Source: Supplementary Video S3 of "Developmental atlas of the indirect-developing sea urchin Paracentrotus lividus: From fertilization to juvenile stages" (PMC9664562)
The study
The authors raise the sea urchin P. lividus at 18°C and describe its anatomy stage by stage, mainly by light microscopy of live specimens. This includes the adult rudiment, the future juvenile that forms on the left side of the larval stomach.

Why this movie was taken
It is part of the description of the rudiment's water vascular system at the primary podia papilla stage. A wild-type, untreated larva is seen from its left side, with the focus deep in the rudiment, at the level of the ring canal (centre) and the radial canals, which extend from it towards the five primary podia. Coelomocytes are free cells found in these canals. It is a single panel of transmitted light with no fluorescent marker; colours are natural. The paper describes red-pigmented cells in the larval epidermis. No clock, scale bar or labels are visible in the frames supplied; frame interval and scale are not stated.

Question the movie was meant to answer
What, if anything, happens inside the ring and radial canals of the living rudiment at this stage, and how do any coelomocytes there behave over time?

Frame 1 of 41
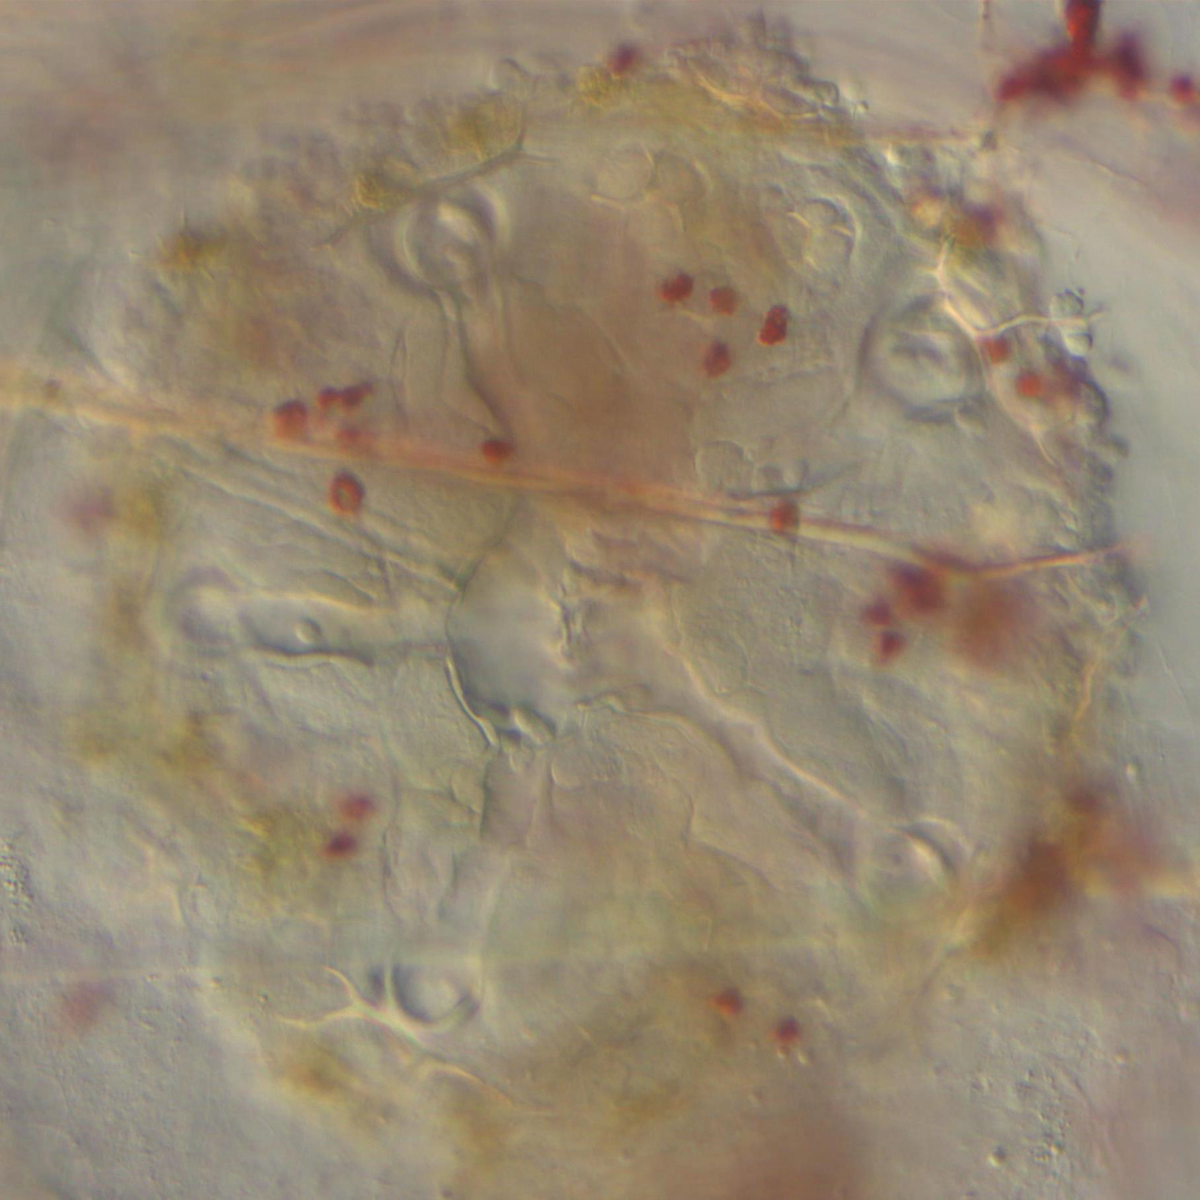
The rudiment is building the juvenile's hydraulic system inside the still-living larva. In sea urchins generally, the left hydrocoel, a coelomic pouch beside the stomach, forms a ring canal and sends out five radial lobes. Each lobe lines a primary podium, the first tube foot, which fluid pressure and muscle in its wall will later extend and retract. The lining is an epithelium, commonly ciliated and partly contractile, so cilia or wall contraction could move the fluid and any free coelomocytes.

Here that plan is already laid out: a clear central lumen opens into pale, thin-walled canals that run outward toward rounded podial profiles. Branched spicules beside two of these show that skeleton is forming, probably the juvenile's. The long rod crossing the rudiment is probably larval skeleton, and the red-pigmented cells are probably larval epidermal cells, outside the canals.

One small, round, refractile body sits free in the lumen of the radial canal that also lies nearest a cluster of pigmented cells, and is probably a coelomocyte. More refractile bodies lie against the ring canal's margin, either coelomocytes or wall folds. A single frame cannot show whether fluid is flowing; displacement of these cells relative to the walls will test that.

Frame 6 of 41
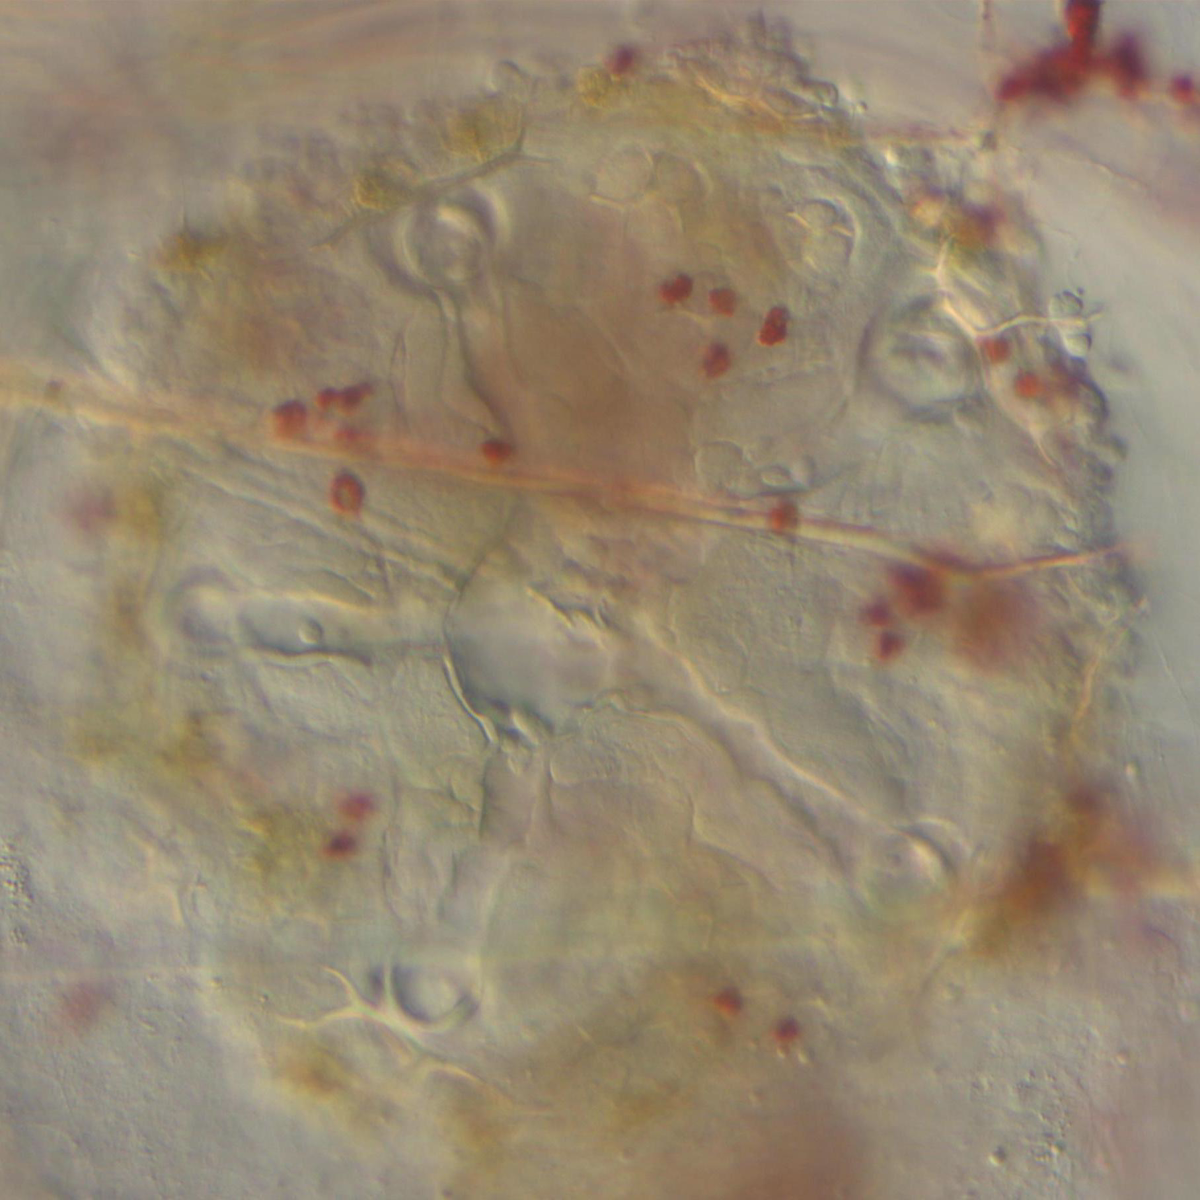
The ring canal is changing shape: its lumen widens on the side facing away from the radial canal that holds the free cell. The ragged border there first holds its place, then swings outward and upward, ending as a crumpled ridge along the upper margin. In frame 4, as it swings, the wall at the mouth of the free cell's canal jerks away from the lumen by about a quarter of a cell diameter and largely recoils in the next two frames. The jerk fades with distance, so it is a local tug or pressure pulse, not a drift of the larva.

The border could be lining that relaxed or was pushed by fluid, or cells stuck to it, so crawling is also possible.

In the radial canal across the ring, a few faint rounded bodies, probably coelomocytes, slide about one cell diameter toward their podium, keeping their spacing. Bodies in the canal of the upper podium also shift podium-ward. Cells moving in file suggest that fluid is carrying them, while the free cell hardly moves, so it is probably attached or its canal exchanges little fluid. Beside the larval rod, one of a pair of rounded bodies becomes more distinct.

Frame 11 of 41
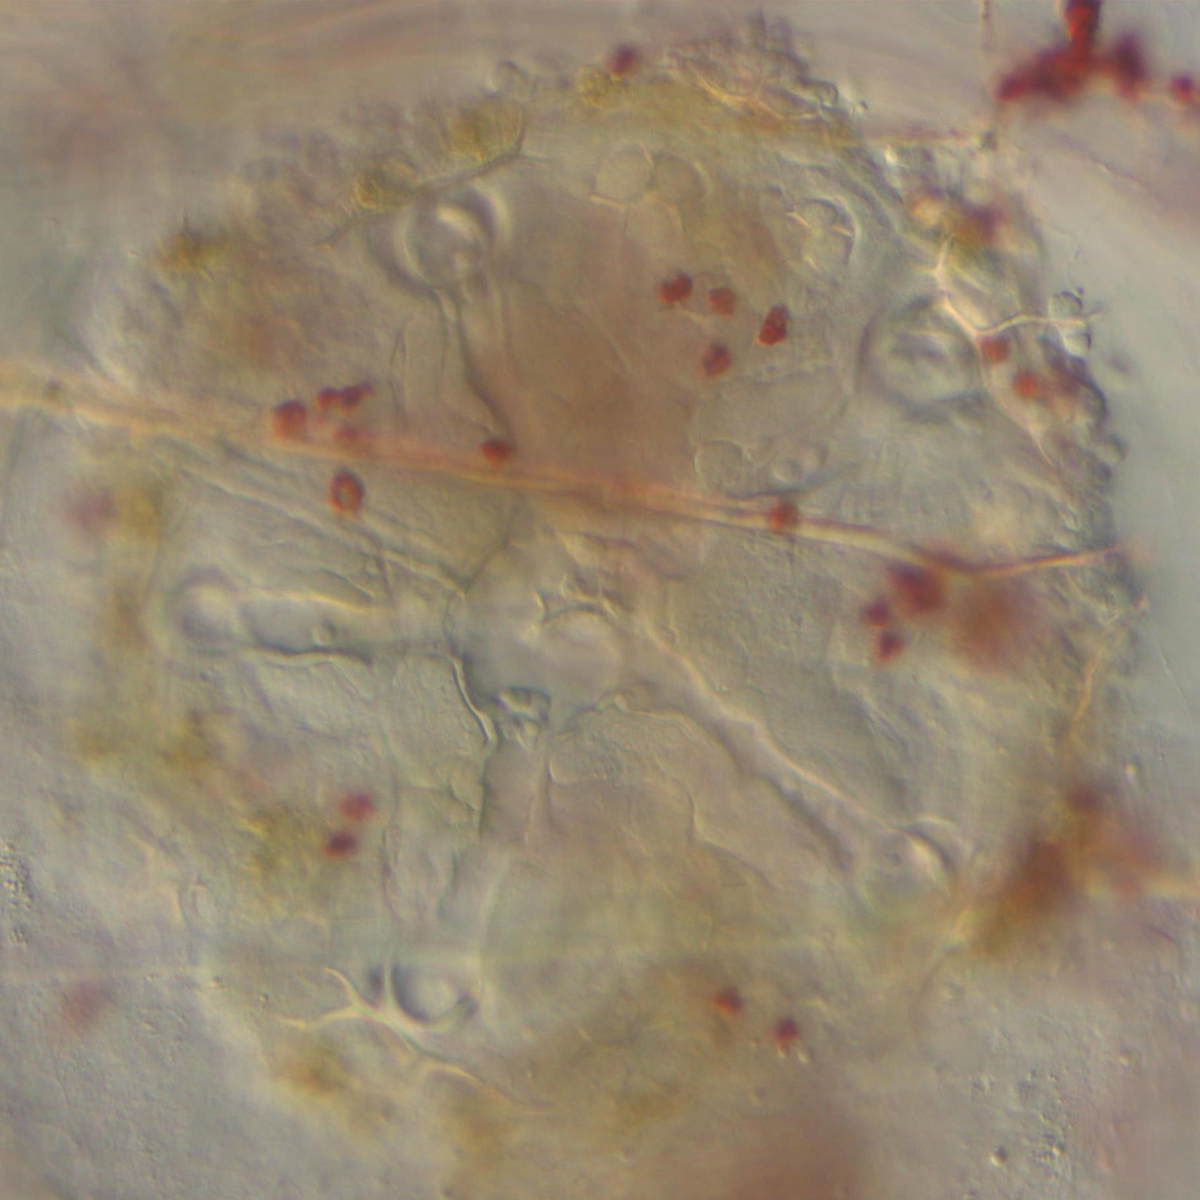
Cells inside the ring canal are probably reshaping themselves. The crumpled ridge on its upper margin draws into an arch with several pointed projections, over a rounded outline bulging into the lumen, while the radial canal walls nearby barely move. Points joined by concave edges suggest a coelomocyte held at a few adhesions, its membrane pulled taut between them; in adult urchins, large phagocytes switch reversibly between sheet-like and filopodial shapes by rearranging their cytoskeleton [PMC9471872]. This weakens my earlier reading of a relaxing wall, although a folded lining is still possible.

Across the lumen, the refractile bodies at the mouth of the lower radial canal gather into a compact cluster in the last two frames, sitting slightly farther into the ring canal. They too are probably coelomocytes.

The file of bodies in the canal opposite the free cell stops near its podium around frame 8 and then edges back toward the ring, still evenly spaced. A reversal shared by the whole file favours fluid that pushes out and draws back over separate cells choosing to turn. The clusters in the ring are not carried along with it, so they are probably attached. The round free cell shifts only slightly and loses contrast, possibly through a small change in depth.

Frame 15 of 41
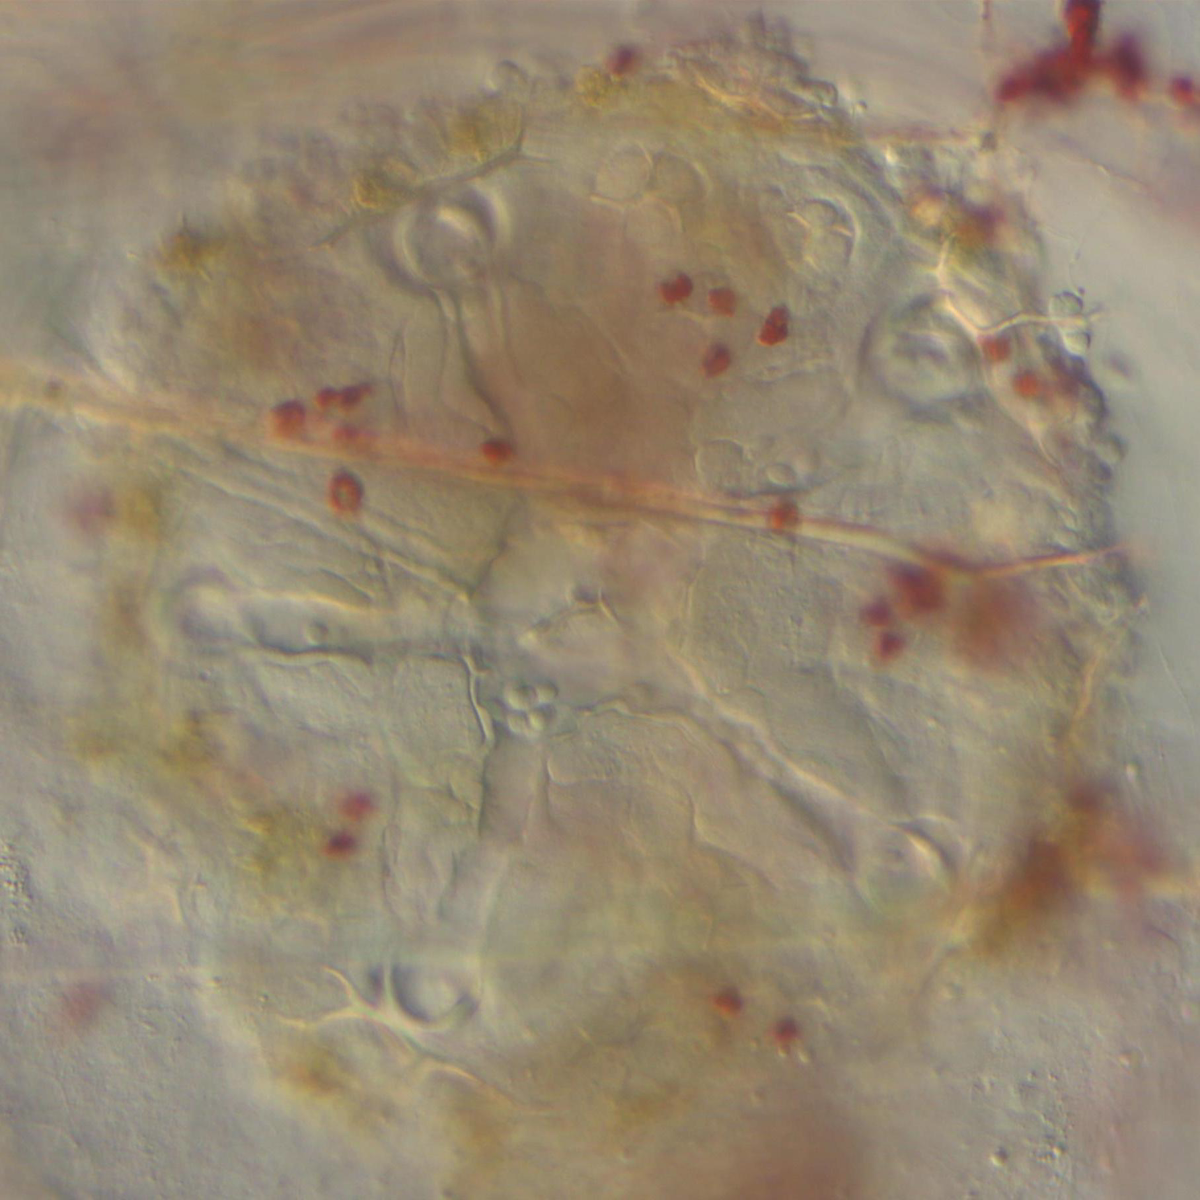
Fluid in one radial canal now appears to surge toward the ring. In the canal opposite the free cell, the file of rounded bodies speeds up after frame 12 and its leading end covers about four cell diameters by frame 15, with the followers keeping roughly their places in line. Such fast, parallel movement fits coelomocytes carried by flow better than crawling, though a string of joined cells pulled along would look similar.

The ring's wall gives way at two places as this happens. The border beside the incoming file begins to move outward, and the corner between the free cell's canal and the lower canal bends about one cell diameter into the lumen. Fluid shifting between canals or local contraction of the lining could do either.

The cells in the ring keep reshaping in place. The upper arched edge loses most of its spiky projections and flattens into a smoother ridge, tapered at one end and knobbed at the other, as an anchored coelomocyte withdrawing some contacts would. The cluster at the lower canal's mouth resolves into a rosette of four or five rounded bodies, which favours a clump of adhering coelomocytes; a single cell packed with large spherules is the alternative. The rosette and the free cell stay put, probably held by adhesion.

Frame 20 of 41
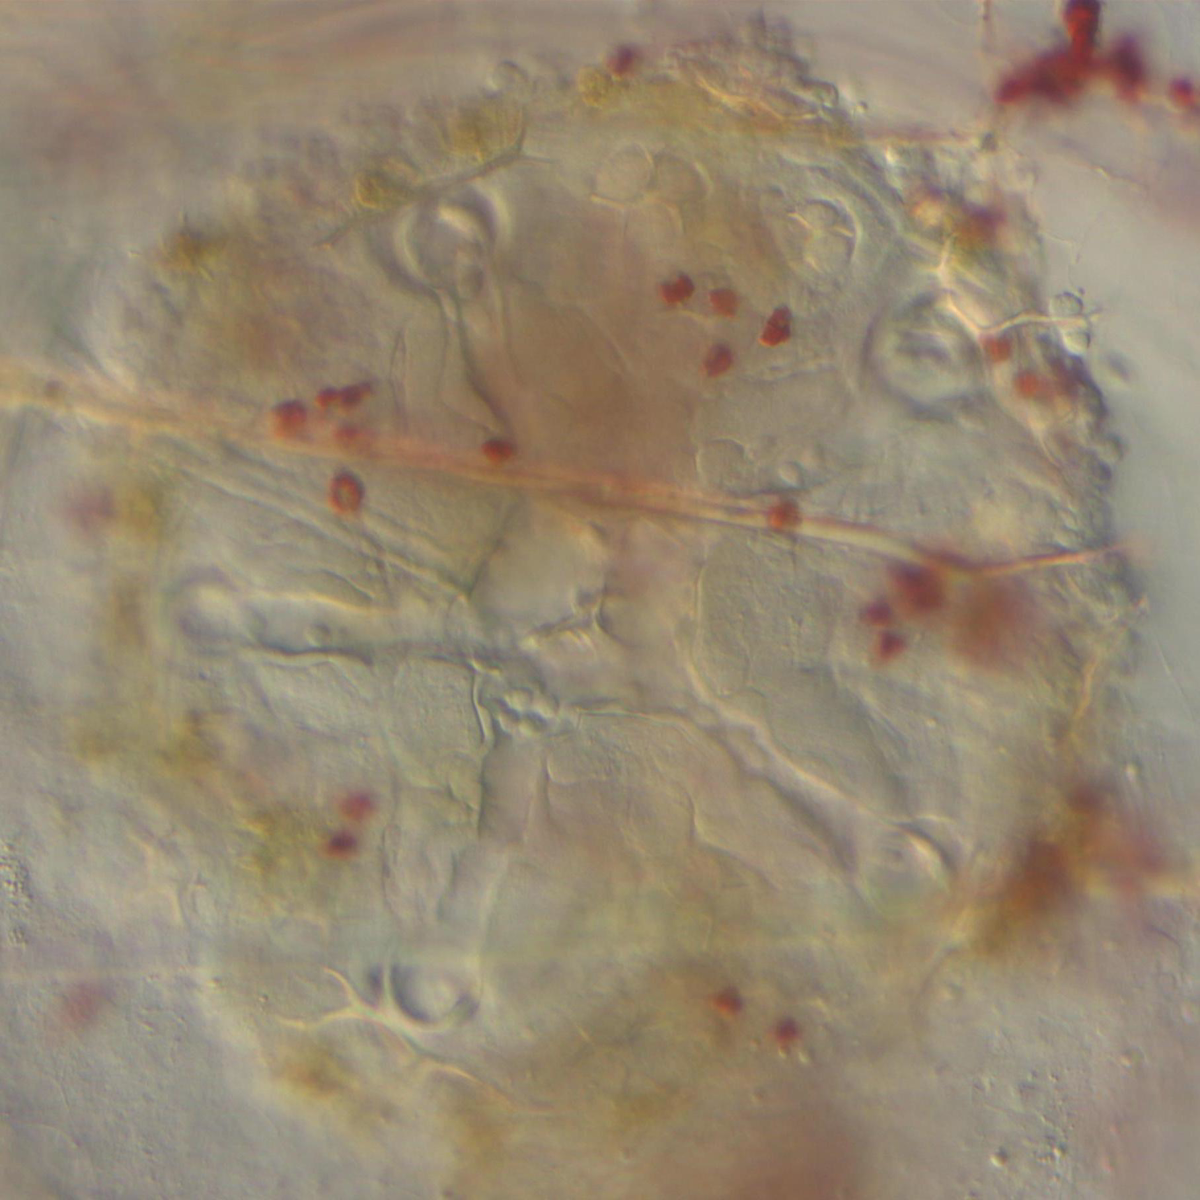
The surge reaches the ring and then turns round. The leading bodies from the opposite canal arrive at the canal's mouth by frame 16, hover there until about frame 19, then the file starts back toward the podium. Back-and-forth travel with shared turning points fits coelomocytes riding fluid that sloshes between ring and podium; crawling cells would rarely all reverse together. The ring's border at this mouth has now moved outward by nearly one cell diameter and stays there, while the corner of the lining beside the free cell's canal holds its inward fold.

In the upper podium's canal, bodies also slide toward the podium, and an oval one becomes clear at its base at the end. It is probably another coelomocyte carried in, helped into view by depth.

The upper cell puts out projections again: its smoothed edge turns fringed midway, then draws into a branched knob with an arm reaching into the lumen. Extension after the earlier retraction suggests probing and re-adhesion, probably driven by actin, though a fold is not excluded. The rosette widens along the wall with its lobes still distinct, so its cells may be shifting past one another. It and the free cell near the pigmented cluster stay put.

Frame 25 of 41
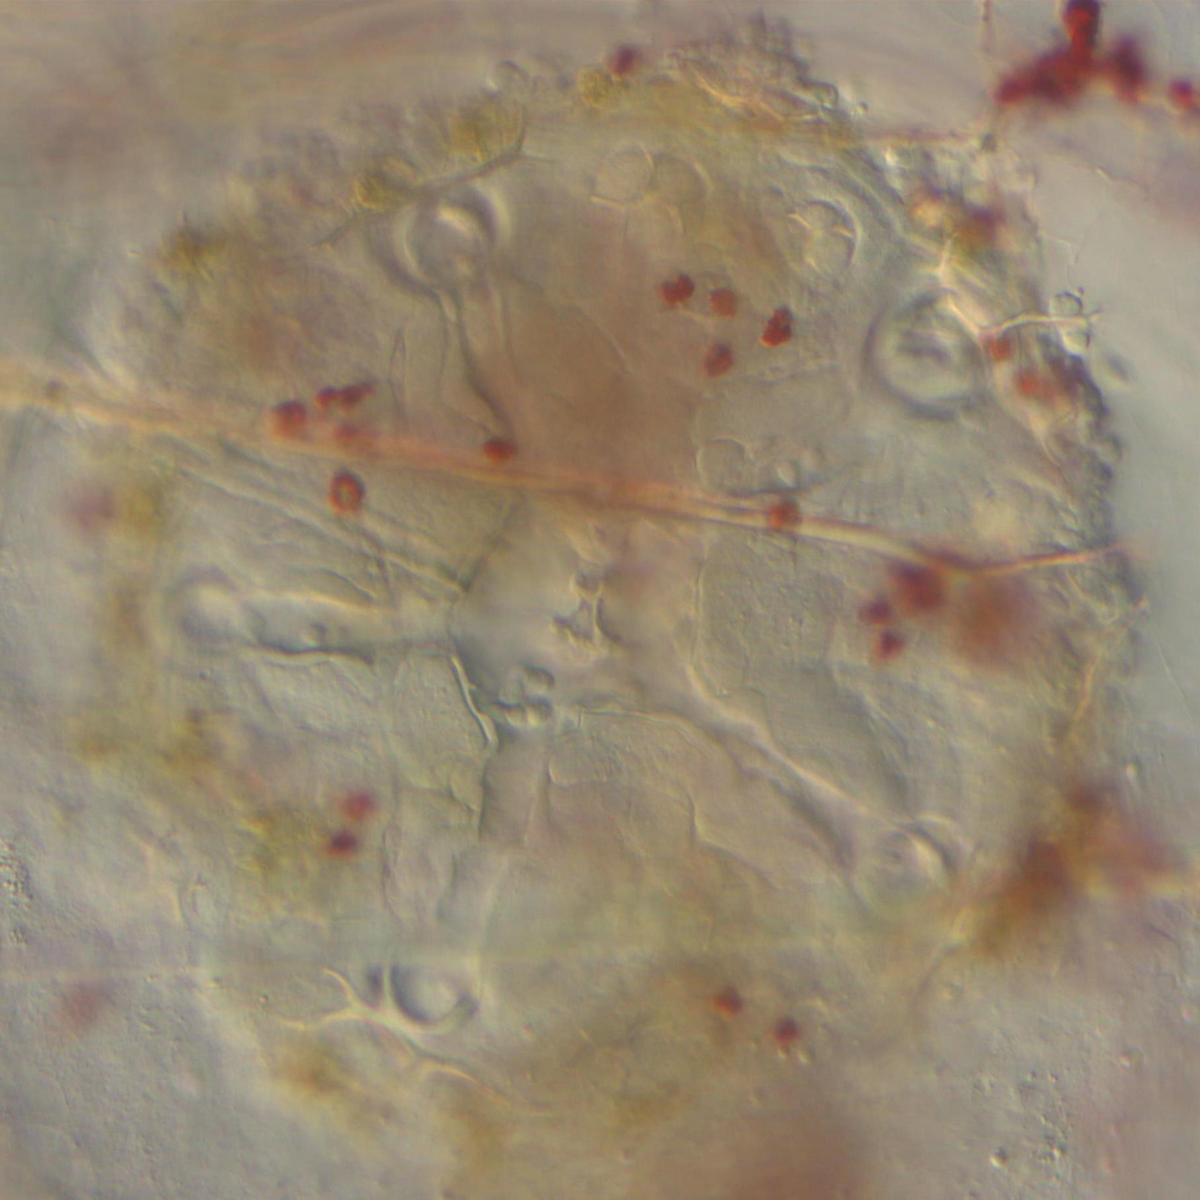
Fluid in the canal opposite the free cell now seems to run outward. Its file of rounded bodies travels podium-ward by about two to three cell diameters, slowing and closing up toward the end of the interval. In the upper podium's canal, the oval body instead turns ring-ward after about frame 21, so it left the podium's base by moving. The canals therefore do not all reverse together, which argues against one pump driving every canal at once.

At the same time, the wall between the free cell's canal and the lower one pulls back, opening that canal's mouth more widely. The fold that reached into the lumen withdraws by frame 25, leaving a smooth, slanted border while the spicules stay still. The lining may have relaxed locally, or fluid pressure may have reshaped it.

The upper cell shortens its inward arm and gathers into a compact, pointed body joined to a small knob, with a fine straight strand running along one side. This fits a coelomocyte retracting while still anchored. The rosette loosens, with rounded bodies separating toward the ring lumen, which favours several cells over one spherule-filled cell. The free cell stays put despite the wider mouth, so it is probably attached or little fluid moves in its canal.

